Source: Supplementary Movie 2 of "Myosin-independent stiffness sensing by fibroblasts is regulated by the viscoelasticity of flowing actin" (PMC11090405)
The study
The authors plate NIH 3T3 mouse fibroblasts on fibronectin-coated silicone gels of different stiffness, measure the traction the cells exert and the retrograde flow of their F-actin, and test what myosin-II and the actin nucleators do by adding inhibitors.

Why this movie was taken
It belongs to the actin flow measurements in cells treated with the myosin-II inhibitor blebbistatin (20 µM); the file's own caption is empty, so the treatment is taken from the text. Five panels, left to right, show different cells on gels of 0.6, 1.3, 2.6, 6 and 12.7 kPa (labelled). Grey is SNAP-tagged actin sparsely labelled with SiR-647 (speckles), by spinning-disk confocal, about 1 h after plating. Coloured arrows are computed flow vectors, presumably coloured by speed; the upper-right bar is the arrow scale, 5000 nm/min. The lower-left bar is a length scale (10 µm in the matching figure). Frames are 6 s apart for 3 min.

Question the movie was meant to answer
With myosin-II inhibited, how fast and where does F-actin flow in cells on gels of different stiffness?

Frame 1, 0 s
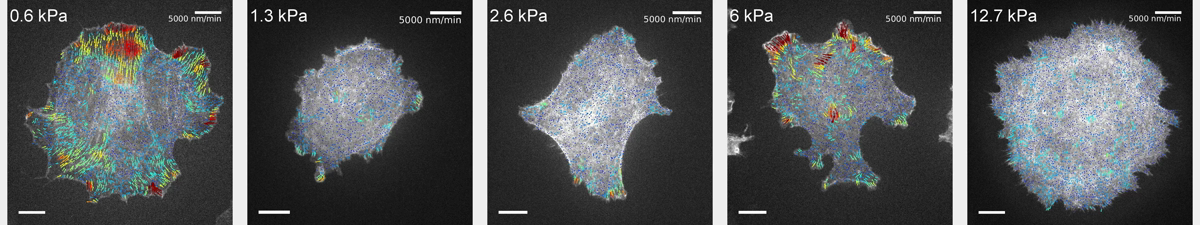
These fibroblasts spread by polymerising actin against the membrane at their edges. Membrane resistance pushes the new filaments inward, and in untreated cells myosin-II pulls on the network as well, giving retrograde flow. Integrins bound to fibronectin, linked to actin through adaptors such as talin, act as a clutch that slows the flow and passes force to the gel. With blebbistatin inhibiting myosin-II, the movie asks how much flow polymerisation can sustain and whether gel stiffness still affects it. Sparse SNAP-actin speckles ride with the network and report its motion.

About an hour after plating, all five cells have spread, and polymerisation probably drives much of the flow at their edges. The 0.6 kPa cell has its fastest vectors in a broad peripheral sector and smaller marginal patches, with slower motion toward the centre. The 6 kPa cell concentrates fast flow in its protruding lobes, while its concave edges are quiet. Its isolated fast interior patches might be ruffles or waves, or speckle mismatches. Actin moves slowly across most of the 1.3, 2.6 and 12.7 kPa cells, although the 12.7 kPa cell is broadly spread with a spiky margin. Speed therefore does not follow stiffness in order here, but one cell per gel cannot separate stiffness from differences in protrusive state.

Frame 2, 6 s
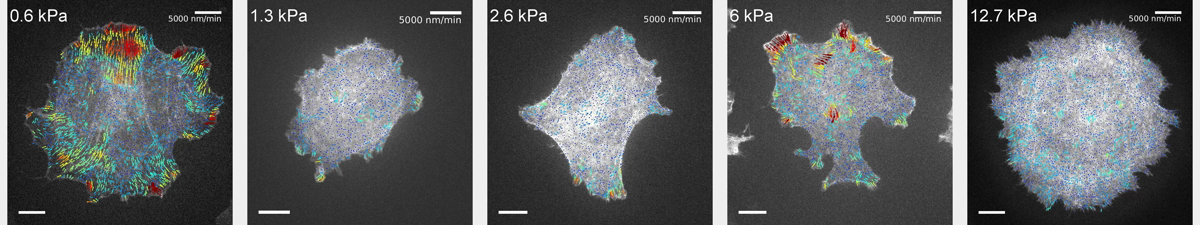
The margins of all five cells hold their positions over these 6 s, as expected over so short a time. Even actin moving at 5000 nm/min would travel only about 0.5 µm. Where the network flows inward behind a stationary edge, new polymerisation must roughly replace what leaves, so the fast sectors of the 0.6 kPa cell are probably treadmilling rather than advancing.

In that cell, one band of fairly fast flow lies a few micrometres inside a thin, spiky margin, with vectors slanting along a shared direction. Polymerisation at the edge could push this network as a coherent sheet over weakly engaged adhesions, but residual contraction deeper in the cell could also contribute, and sparse speckles at the dim margin may hide flow there.

The vector field repeats that of the previous frame in every cell, so one estimate is shown twice and the sameness does not show steady flow. It stays the same although the grey images of several panels brighten or darken, so such flicker need not mean that the measured flow, or the amount of actin, has changed.

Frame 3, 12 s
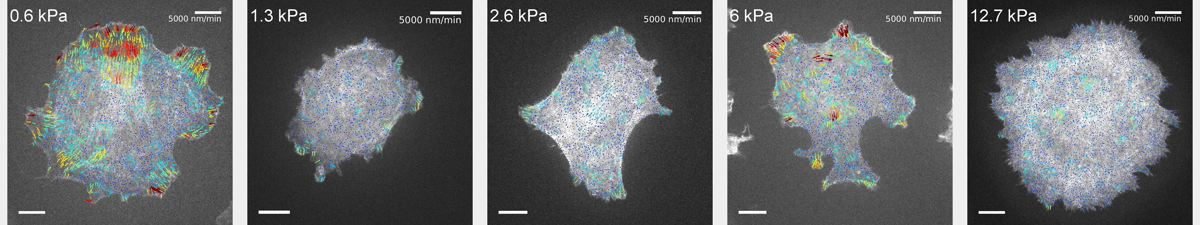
The 0.6 kPa cell keeps driving actin inward through the same sector. Local vectors change elsewhere, so the flow is re-estimated over time, although neighbouring estimates probably share frames. The sector's recurrence supports a coherent flow over at least these seconds, with myosin-II inhibited and the edge nearly stationary. Along the margins on one side and at the base, flow already slows.

Parallel vectors in the main sector run from the margin roughly 24 µm inward, then give way abruptly to slow actin. That is deeper than a typical lamellipodium, and speed does not simply decay inward: slower stretches separate fast bands. Edge polymerisation could push a weakly clutched sheet this far, but the deeper bands may also reflect dorsal ruffles or residual contraction. The sharp inner limit probably marks stronger coupling or network disassembly.

In the 6 kPa cell, fast flow persists in the upper lobes. Its two interior patches remain too, but the upper one changes heading, and shared frames alone could carry a speckle mismatch this long. The other three cells remain mostly slow.

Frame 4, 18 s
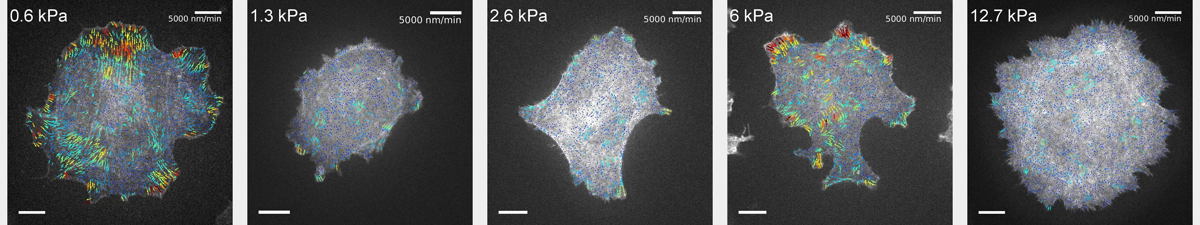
The 0.6 kPa cell still drives actin inward through the same sector, but the stream weakens, most of all at its deep end. Very fast vectors give way to moderate ones in the innermost several micrometres, so fast, continuous flow now reaches only about 16 µm in, while the outer band loses less speed. A stream that shortens from its inner end suits adhesions or crosslinks regaining hold there, or a weaker pull from deeper in the cell, better than a failure of assembly at the edge. The lobe on the near flank also slows sharply. On the opposite flank, moderate aligned vectors run along straight actin bundles over nearly the same area as before, so different sectors need not change speed together.

In the 6 kPa cell, the two compact fast patches give way to scattered, moderately fast vectors in the interior and near the base of the lower extension. This suits brief ruffles or speckle mismatches better than lasting interior flow. Lobe tips stay fast. The other three cells remain slow, and no edge visibly advances.

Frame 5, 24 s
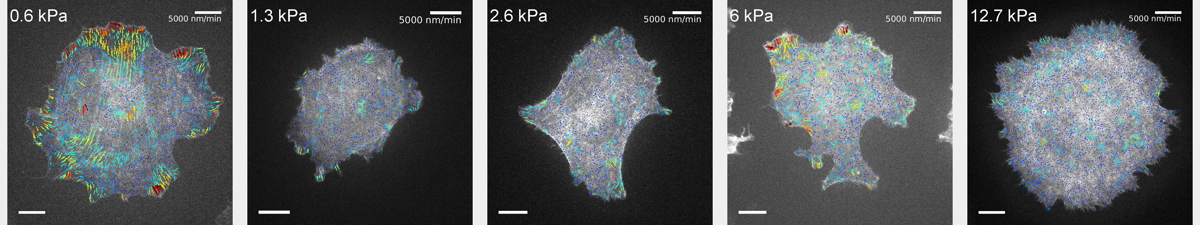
With myosin-II inhibited, the 6 kPa cell now moves actin quickly almost only at its margin. The scattered fast vectors in its interior and at the base of its lower extension have largely given way to slow ones, while two upper lobes keep fast inward flow at their tips. This is what edge polymerisation would produce: filaments are pushed in from the membrane, then slow within a few micrometres as adhesions or crosslinking resist them, or the network disassembles. The loss of the interior signal makes a sustained interior flow unlikely.

Edge flow is itself patchy: lobes on one flank slow, while a short stretch of the opposite margin speeds up, suggesting local control of polymerisation or clutch engagement.

In the 0.6 kPa cell, the main sector stays very fast at its margin, but flow deeper than about 15 µm has slowed further, so the stream is now clearly shorter than at the start. Moderate flow along the opposite flank and small fast marginal patches continue. The other three cells stay slow.

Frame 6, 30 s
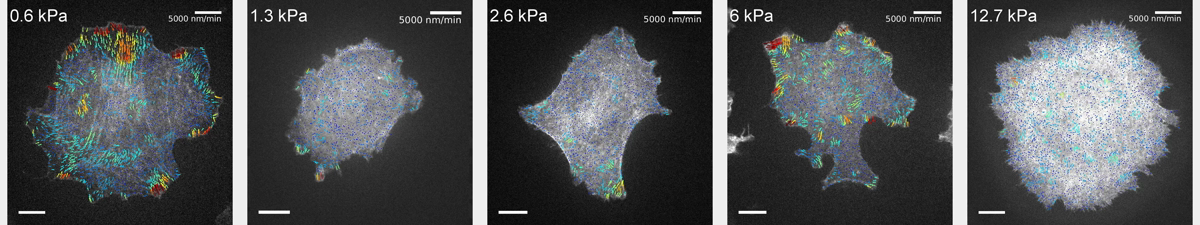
With myosin-II inhibited, the 0.6 kPa cell keeps driving actin quickly through the outer 15 µm or so of its main sector, while the deeper part stays slow and the outline barely moves. On the opposite flank, the aligned flow slows from moderate to weak, although its vectors still share a direction. The flank and the main sector therefore weaken on different schedules, which favours local changes in polymerisation, grip or pull over one cell-wide change. Straight actin bundles show in the interior and along that flank, where the vectors run parallel to them; some bundles probably survive partial myosin inhibition, or are held by crosslinkers.

The 6 kPa cell keeps fast flow at its upper lobe and regains it along that flank. Fast vectors also return at the base of its lower extension, so its flow is no longer purely marginal.

Small fast patches appear at a protruding tip of the 2.6 kPa cell and, more weakly, of the 1.3 kPa cell. In the 12.7 kPa cell, scattered interior patches change place without a common direction, so they are probably tracking noise; its brightening extends into the background and need not mean new actin.

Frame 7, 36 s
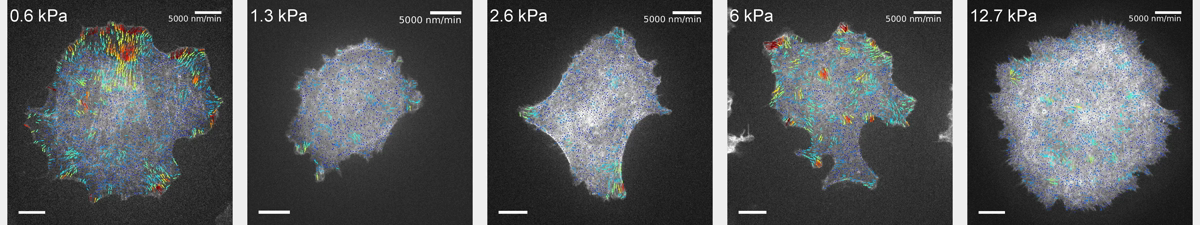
With myosin-II inhibited, the 0.6 kPa cell speeds up its main stream again, but not at the membrane: the margin was already very fast, and the gain comes in the band about 8 to 12 µm behind it and further in, where moderate flow once more reaches roughly 25 µm. A rise that starts behind the edge does not require faster polymerisation there. Adhesions slipping more easily, or residual contraction pulling from deeper in the cell, would fit as well or better. The lobe on the near flank also speeds up, while flow along the opposite flank keeps fading, so the sectors are probably regulated separately. The outline holds.

The 6 kPa cell keeps fast flow at its upper lobe tips, and a compact fast patch appears in its interior. Such patches come and go within seconds, which suits brief ruffles or speckle mismatches rather than sustained flow.

Actin in the 12.7 kPa cell stays mostly slow, with small faster patches that shift place and share no direction. Its earlier brightening has faded, too quickly for a real cell-wide change in actin. The 1.3 and 2.6 kPa cells remain slow apart from small patches at their tips.

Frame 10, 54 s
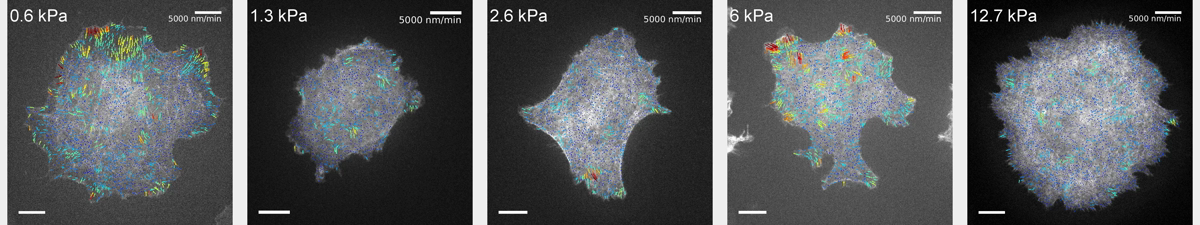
With myosin-II inhibited, the 0.6 kPa cell's surge subsides over these 18 s. Flow fades first in the deep part of the sector and at its central margin, then in the outer band, which falls to moderate speed but still points inward; only a short marginal stretch stays very fast. Moving flow now reaches roughly 13 µm inward, about half its depth at the start. The edge has drawn in by less than 1 µm, but actin just behind it is thinning, so outflow may be starting to exceed assembly. Weaker polymerisation, firmer adhesion grip or a weaker pull from inside could all shorten the stream.

In the 2.6 kPa cell, fast flow at the lower tip wanes, and a compact patch of similarly aligned fast vectors appears several micrometres inside the lower margin and strengthens. A dorsal ruffle or local residual contraction could cause it, although speckle mismatches shared between tracking windows remain possible.

The 6 kPa cell keeps fast upper lobes and recurring interior patches near them. The 1.3 kPa cell briefly speeds up at two tips and in one interior patch at 48 s, but this has largely gone by 54 s; the 12.7 kPa cell stays mostly slow.

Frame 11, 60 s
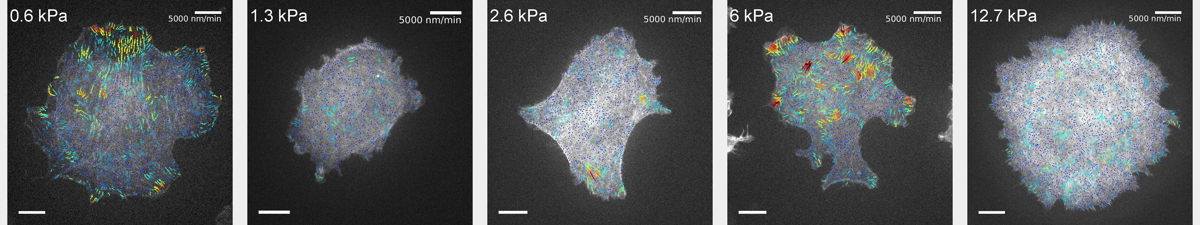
With myosin-II inhibited, the 0.6 kPa cell regains flow only near its edge: vectors at the centre of the sector's margin speed up again, the outer band holds its moderate speed, and actin deeper than about 14 µm stays mostly slow. The other flanks are among their slowest so far, so the broad flow seen around the cell at the start has shrunk almost entirely to this one sector. A recovery confined to the first micrometres suits renewed polymerisation pushing against a network that is held further in.

The 6 kPa cell instead becomes more active. Its interior and one upper lobe gain fast vectors, with several compact patches of differing heading, and the tip of its side lobe speeds up. Ruffles or speckle mismatches could explain the patches, since they share no path in from the edge.

In the 2.6 kPa cell, the patch inside the lower margin remains in place, slightly slower. The 12.7 kPa cell shows short, moderate vectors recurring among its marginal spikes, probably local polymerisation-driven flow, while its interior patches shift without a shared direction. Its brightening includes the background, so it need not mean more actin. The 1.3 kPa cell stays slow.

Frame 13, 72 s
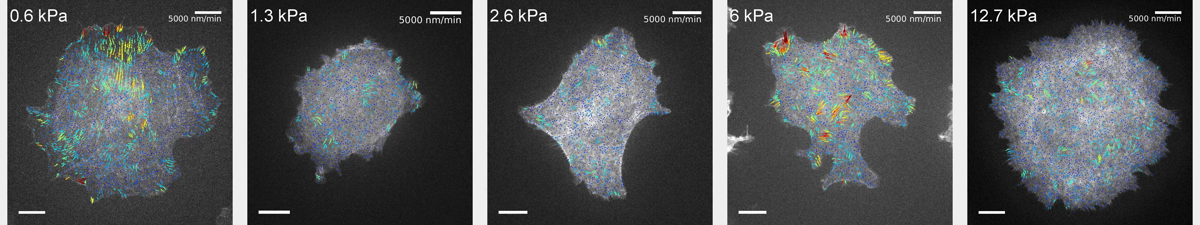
With myosin-II inhibited, the 0.6 kPa cell again moves actin deep in its main sector. A separate band of aligned vectors about 18 to 26 µm from the edge begins to speed up at 66 s, together with the margin, and strengthens by 72 s, while actin between this band and the outer one stays slow. Two fast zones with a slower gap are hard to explain by a sheet pushed only from the membrane; residual contraction or elastic recoil deeper in the cell probably adds to the flow. Overlapping tracking windows limit the timing. The edge has drawn in by just under 1 µm, and flow on the lower flank recovers only slightly.

The 6 kPa cell keeps very fast flow at two upper lobe tips, but its side lobe slows, so that patch was brief. Its fast interior vectors shift toward the base of the lower extension; ruffles and mismatches both remain possible.

The 2.6 kPa cell's lower patch is gone, leaving its actin almost uniformly slow. The 1.3 kPa cell gains small, moderate marginal patches, whereas the 12.7 kPa cell's scattered patches still share no direction.

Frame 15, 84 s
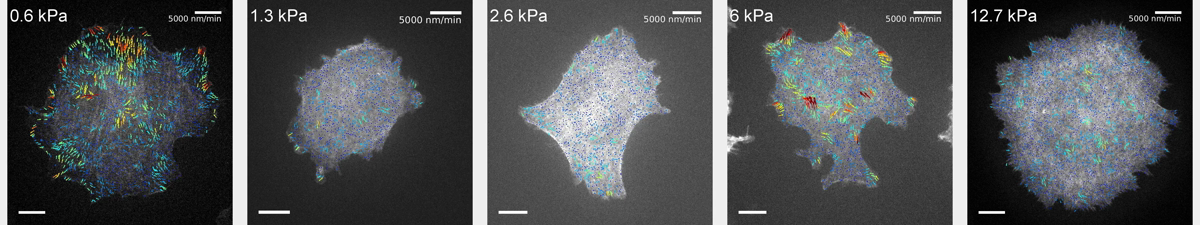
With myosin-II inhibited, the 0.6 kPa cell now moves actin inward along more of its perimeter. Moderate to fast vectors spread along the lobe beside the main sector, one side and part of the opposite margin by 78 s and mostly stay by 84 s. This suits retrograde flow restarting at many edge sites, perhaps through a shared cue such as membrane tension. In the main sector, fast flow strengthens in the outer band but now starts a few micrometres behind the edge, where the actin has visibly thinned, while the separate deep band slows and a central patch appears. Network is thus leaving the outermost zone faster than assembly refills it, and the edge has drawn in by about 1 µm.

The 6 kPa cell keeps fast upper lobe tips. Its fast interior patches shift between sites, with no steady path inward from the edge.

In the 2.6 kPa cell, actin stays slow along the bright, concave rim, and only small, brief patches speed up near its tips. That rim is probably a crosslinked bundle anchored between adhesions, with little edge polymerisation. The 1.3 and 12.7 kPa cells remain mostly slow.

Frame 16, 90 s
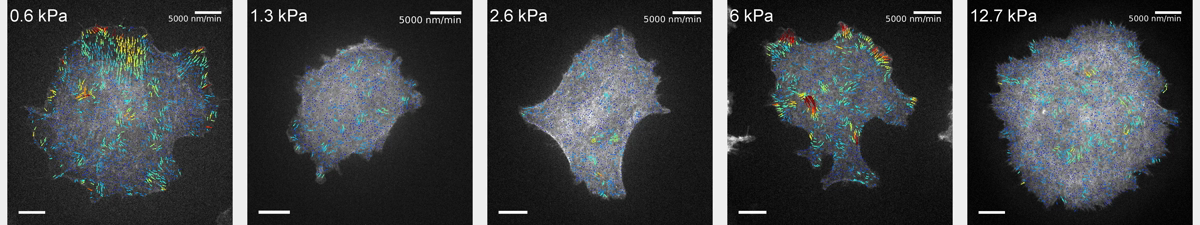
With myosin-II inhibited, the 0.6 kPa cell loses the recovered flow on its lower flank but keeps it in the lobe beside the main sector and along one side, so the wider activity at 84 s fades unevenly rather than switching off together. That weakens the idea of one shared cue such as membrane tension. The main sector keeps a continuous inward stream of parallel vectors to about 18 µm, slightly slower than before and still starting behind the thinned edge. In the lower lobe beside the concave edge, aligned moderate vectors strengthen and extend several micrometres inward from the margin, which suits local polymerisation pushing a weakly gripped network. The central patch loses vectors and alignment, so it is probably a ruffle or a mismatch rather than a contraction centre.

The 6 kPa cell keeps very fast flow at its upper lobe tips. One interior patch persists and another disappears, while fast vectors stay beside the concave edge at the base of the lower extension. The other three cells remain mostly slow, with scattered patches that share no direction.

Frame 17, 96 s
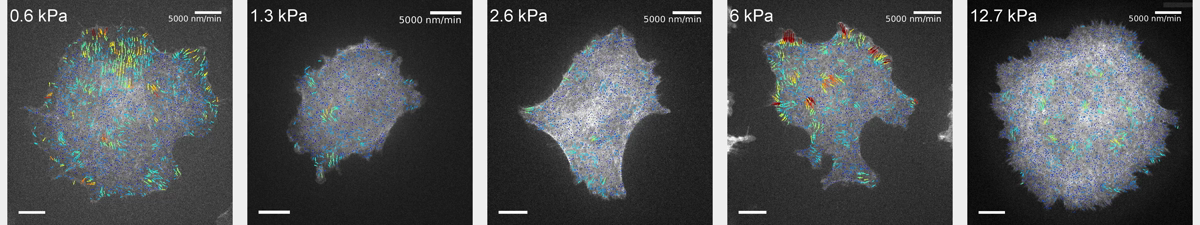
With myosin-II inhibited, the 1.3 kPa cell still moves most of its actin slowly, but a compact group of faster vectors about 5 µm across appears well inside its margin. The vectors splay and curve rather than sharing one direction, and no fast stream links them to the edge, so this is not a pushed sheet like that of the 0.6 kPa cell. A brief dorsal ruffle or local contraction could produce it, but speckle mismatch is at least as likely: the cell's weaker interior patches vanish in the same step, and a few vectors lie just off its margin.

The 0.6 kPa cell keeps its main inward stream, but its outer band slows while the deeper part keeps its speed or gains a little. Flow that weakens near the edge before it weakens inside is not simply passed inward from the membrane at each moment. The aligned flow in its lower lobe persists, and its central patch is nearly gone, so that was transient.

The 6 kPa cell keeps fast upper lobe tips and strengthens flow along one flank, while the fast vectors at the base of its lower extension fade. Actin in the 2.6 and 12.7 kPa cells stays mostly slow.

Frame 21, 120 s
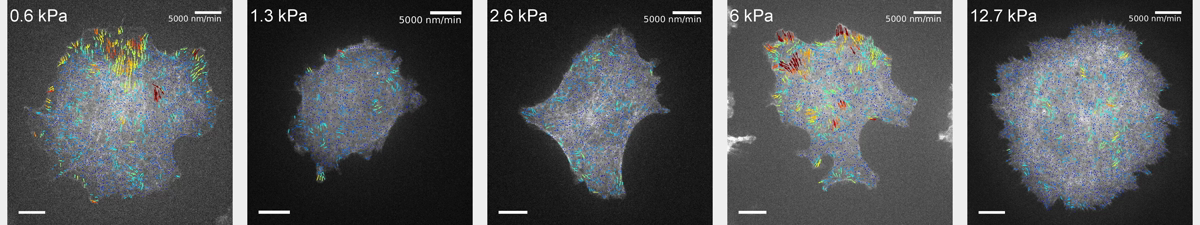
With myosin-II inhibited, the 0.6 kPa cell renews its inward flow almost entirely in the main sector: the stream slows to moderate at 102 s, speeds up through its depth at 108 s, then keeps its fastest vectors in the outer half of its depth. Its edge does not hold: it has drawn in by about 1.5 to 2 µm since the start, and the thinned zone behind it has widened to roughly 7 µm. Flow therefore continues while assembly at this edge falls behind, so adhesion slip, recoil or residual contraction probably contributes alongside polymerisation. Flow in the lower lobe is lost by 108 s. A compact, very fast patch appears at 114 s, well inside the other flank, and is still there at 120 s, apparently unconnected to the edge; a ruffle or a speckle mismatch shared between overlapping windows is likelier than pushed flow.

The 6 kPa cell keeps fast lobe tips, while very fast patches behind them and near the base of the lower extension change place.

The 1.3 kPa cell's interior group disperses by 102 s, so it was transient. The 2.6 and 12.7 kPa cells stay mostly slow, despite brief faster patches near the 2.6 kPa cell's tips.

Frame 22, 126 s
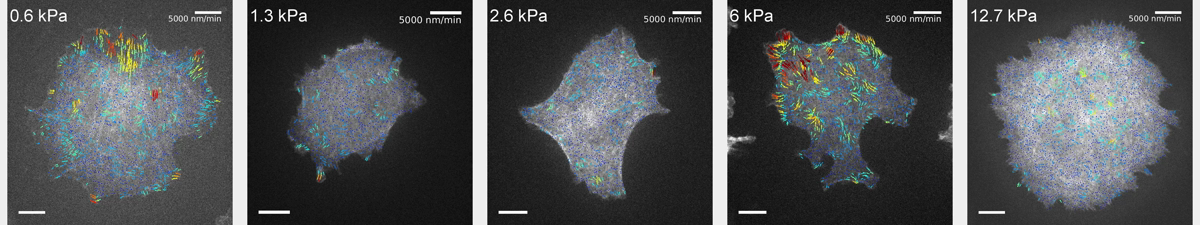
With myosin-II inhibited, the 6 kPa cell now moves actin quickly across much of its upper lobes and the flank below them, where fast vectors form adjoining groups with different headings instead of one inward stream. Polymerisation at several lobe edges could push a weakly gripped network in different directions, and ruffles could add to it, but speckle mismatch remains possible. The two very fast patches near the base of the lower extension vanish within 6 s, leaving moderate, partly curving vectors, so they were not a lasting contraction centre. Its outline and concave edges hold.

The 0.6 kPa cell keeps fast inward flow through its main sector, strongest several micrometres behind the thinned edge and fading by about 20 µm, while the interior patch on the other flank stays in place, apparently still unconnected to the edge. Small fast patches appear at its lower margin. The 1.3 kPa cell gains fast flow at its lower tip; the 2.6 and 12.7 kPa cells stay mostly slow.

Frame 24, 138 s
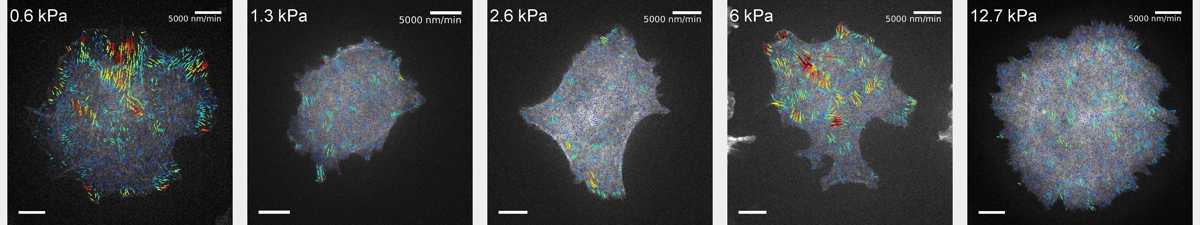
With myosin-II inhibited, the 0.6 kPa cell again drives its main inward stream deep: at 138 s the fast outer band continues into vectors that reach a very fast patch near the cell centre. The patch was already there at 132 s, before the stream visibly joined it, so pushing from the edge need not have caused it; a ruffle or residual local contraction could add motion. The stream now starts several micrometres behind the edge, which has drawn in by about 2 µm and lost its bright actin rim, so fast flow persists while assembly there fails to refill the network. Flow also strengthens in the lobe beside the sector and along other margins, so parts of the periphery are still active. The isolated interior patch on the other flank is gone by 132 s.

The 2.6 kPa cell speeds up a compact patch in its lower lobe, which peaks at 132 s and then slows. Fast motion has recurred in this region, making chance mismatch less likely.

The 6 kPa cell keeps fast flow behind one upper lobe and regains a fast patch near the base of its lower extension. The 1.3 kPa cell's tip slows; the 12.7 kPa cell stays mostly slow.

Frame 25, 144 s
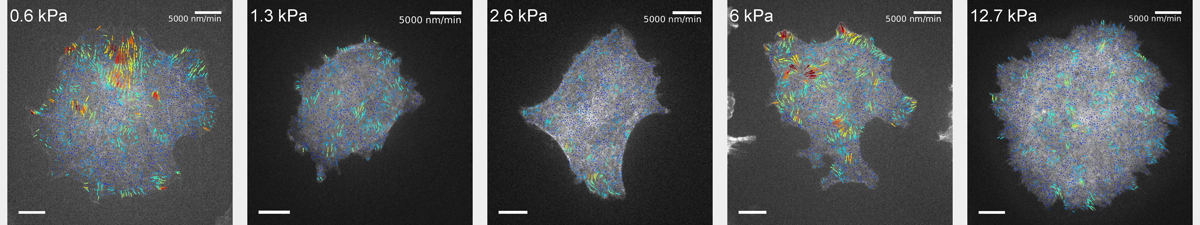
With myosin-II inhibited, the 0.6 kPa cell keeps driving actin inward through its main sector, with fast vectors running from behind the thinned edge to about 26 µm inside it. Only the link beyond that, toward the cell centre, breaks off within 6 s. The very fast patch near the cell centre shrinks to a few vectors, so it was not a lasting contraction centre; a small fast patch appears several micrometres away. Flow in the lobe beside the sector that had strengthened also weakens, so that rise was brief. Aligned moderate vectors extend along the lower margin, which suits local polymerisation. A second interior patch on the opposite flank persists with similar alignment, perhaps a ruffle, though overlapping estimates could also carry it.

The 6 kPa cell keeps fast upper lobes, but its interior fast band splits into smaller patches. The 1.3 kPa cell gains moderate marginal vectors, the 2.6 kPa cell's lower lobe slows, and the 12.7 kPa cell stays mostly slow.

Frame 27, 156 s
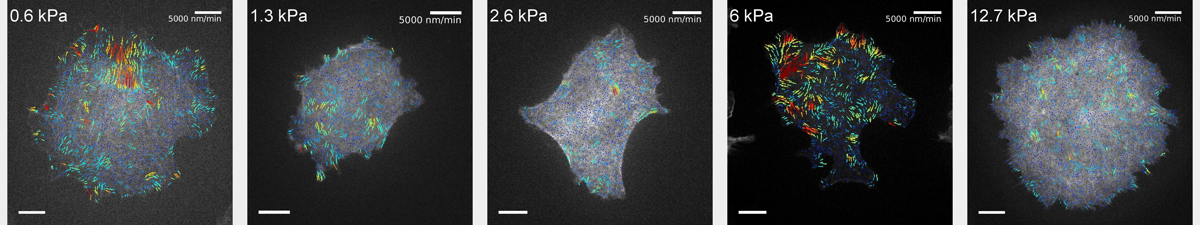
With myosin-II inhibited, the 6 kPa cell now moves actin fastest behind one upper lobe, where a very fast, aligned patch forms by 150 s and enlarges by 156 s while the outline holds. Flow on the flank beside the lower extension also strengthens, with a second fast patch lasting through both frames. Edge polymerisation could push weakly gripped network there, and a ruffle could add to it. The moderate vectors that swirl through the interior at 156 s are not clearly a new flow: their speed there is about the same as 6 s earlier, and the darker grey image mainly makes them stand out.

The 0.6 kPa cell keeps its main inward stream fast to about 26 µm in both frames, although the actin in its outermost several micrometres is now sparse. It gains moderate flow along the lower flank that persists at 156 s, though neighbouring estimates may share frames. Its small interior patch fades.

The 2.6 kPa cell's lower lobe stays moderately fast at 150 s, then slows, again a transient. The 1.3 kPa cell gains scattered interior vectors without a common direction, and the 12.7 kPa cell stays mostly slow.

